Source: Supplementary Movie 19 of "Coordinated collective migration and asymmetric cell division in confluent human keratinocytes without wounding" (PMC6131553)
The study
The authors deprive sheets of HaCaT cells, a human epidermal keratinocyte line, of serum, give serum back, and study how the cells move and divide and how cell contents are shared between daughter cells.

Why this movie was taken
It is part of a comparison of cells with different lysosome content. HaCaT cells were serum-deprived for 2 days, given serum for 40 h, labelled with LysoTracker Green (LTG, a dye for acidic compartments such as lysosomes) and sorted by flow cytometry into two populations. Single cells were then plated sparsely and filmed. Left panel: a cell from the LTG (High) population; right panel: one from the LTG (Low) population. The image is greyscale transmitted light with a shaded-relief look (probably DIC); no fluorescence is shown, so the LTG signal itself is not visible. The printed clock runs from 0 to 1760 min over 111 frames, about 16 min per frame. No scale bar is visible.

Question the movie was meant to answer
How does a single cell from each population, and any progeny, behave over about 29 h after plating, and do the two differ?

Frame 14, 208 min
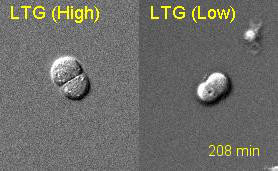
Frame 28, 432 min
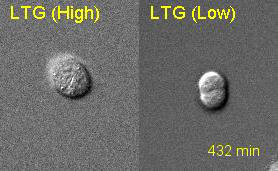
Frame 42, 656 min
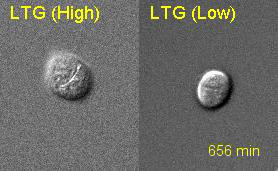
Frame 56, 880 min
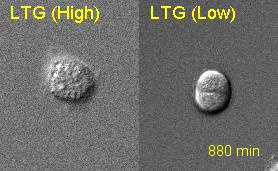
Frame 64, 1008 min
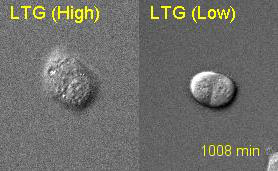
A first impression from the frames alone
An unspread two-keratinocyte pair turns on one spot for about 21 h, apparently in one direction. The contact axis moves in every interval and the hollow shows counterclockwise turning from 1120 min. Drifting bodies pass while the pair keeps its place and pace, which favours an internal drive. Rotating epithelial doublets are known, usually in gels, where asymmetric cortical myosin can drive them. A sorted keratinocyte pair on an open dish with no visible lamella is less expected, and the background does not mention it. No axis step comes near zero, as a slow reversal would require. Active drive and one direction before about 656 min are inferences.

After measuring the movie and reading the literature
Paired skin cells spin, slowing as they grow
Two sister human skin cells stay in place and turn around each other for about 21 hours, probably about 15 times in one direction while slowing to about a third of the starting speed; the paper itself filmed and counted such turning.

What is not shown comes first. The direction of turning in the first hours is not resolved at 16 min per frame, no drug, flow or myosin test exists, and everything measured here is one pair.

After the LTG (Low) cell divides, its two daughters stay joined and turn around each other until the next mitosis about 21 h later. This is real: the axis steps are more regular than shuffled ones in 9 of 9 windows, registration gives the same steps, and the centre stays within a pixel. From frame 72 a dark hollow marks one daughter, and 21 of 21 steps are counterclockwise, with the same total as the axis.

One part of the first reading is probably wrong: the pair does not keep its pace. Followed back from the hollow, the step grows smoothly from about 45 to 125 degrees per frame. As one direction, that is about 15.6 turns, slowing from one turn in 46 min to one in roughly 105-160 min while the outline nearly doubles in area.

Because the daughters look alike, 125 degrees one way equals 55 the other. The rival needs a reversal at equal speed near the 90-degree step. A test of which daughter is darker passes its control on the hollow and modestly favours counterclockwise in frames 26-53, but ties in 46-71 and does not decide 14-33; texture gave nothing before frame 72. The authors, who had 4-min images, drew counterclockwise arrows. Internal drive is a sound inference from the fixed centre and from debris drifting past; the engine is unknown.

The LTG (High) pair mostly holds one orientation: 33 of the 40 clearer frames lie within 30 degrees of one axis, but only 49 of all 80, so partial turning in blurred frames remains possible.

The finding is the point of the movie. Its legend is 'Rotational motility of cells seeded at clonal density'; Fig. 7b-d and the text illustrate and count two-cell rotations, 3.0 on average for Low and 1.8 for High, n = 350, as a parameter previously used to predict stemness. Supplementary Fig. 11 adds no rotation data. A 2015 paper titled on rotation of paired human keratinocytes is cited elsewhere but could not be read. Unconfined T84 colonies also rotate in one direction, slower when larger.

What is left is small: the 'representative' pair is near the top of the authors' plot if the one-direction count holds, and slowing within one cell cycle is not described in the passages I searched. The authors' 4-min data could settle both.

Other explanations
1) Clockwise early, then reversal: a step of 125 deg counterclockwise equals 55 deg clockwise. The pair would have to speed up to about 90 deg per 16 min clockwise, then flip at nearly equal speed (86 before, 80 after, for a flip at frame 34). Frames 26-45 favour persistence (3.3 vs 0.4), but frames 14-33 do not decide (0.7 vs 1.5, leaning weakly to the rival). Likelihood 0.1. It would also remove most of the slowing.
2) Flow or stage motion: fixed centroid, stable field, debris drifting past without changing the turning. Under 0.03; not tested by stopping flow, and the High panel may be from another well.
3) Random rocking: coherent in 9 of 9 windows, 21 of 21 hollow steps one way. Under 0.02.
4) DIC shading artefact: shading biases single angles (step jitter) but cannot accumulate turns; hollow and axis totals agree. Under 0.02.

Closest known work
Nearest: PMC6131553 (source, opened): same cells and movie, rotations counted; what is left is the time course of speed in this one pair.
PMC9943890 (opened at search words): unconfined T84 colonies rotate persistently in one direction, either sense equally likely, and absolute angular velocity falls with cluster area. Same: open substrate, one direction, slower when larger. Differs: many-cell colon colonies.
PMC6904747 (opened at search words): keratinocyte stem cell motion; cites Tate 2015, 'Rotation is the primary motion of paired human epidermal keratinocytes'. Tate was not found in the collection and not read, so it may already report duration, direction or slowing.
PMC4411274 was tried and is not in the open collection. MDCK doublet rotation by asymmetric cortical myosin is from memory; searches did not find it.

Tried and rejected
Mod-360 polar registration: odd harmonics peaked near 180 deg in early windows, usable only from about frame 78. Sister texture asymmetry: uninformative before frame 72 though it passed the hollow control; sister darkness asymmetry: helpful only in frames 26-53, tied in 46-71, undecided in 14-33. Nearest-step count ignoring direction gives 13.0 turns, a mixture of aliases. Four-cell stage not analysed (90 deg ambiguity). Automatic High-pair line angle is noisy: 31 of 80 frames fall outside 30 deg, mostly low-contrast mid-movie frames, so slow or partial turning there is not excluded. Ten searches did not retrieve the keratinocyte pair-rotation paper or doublet mechanism papers.

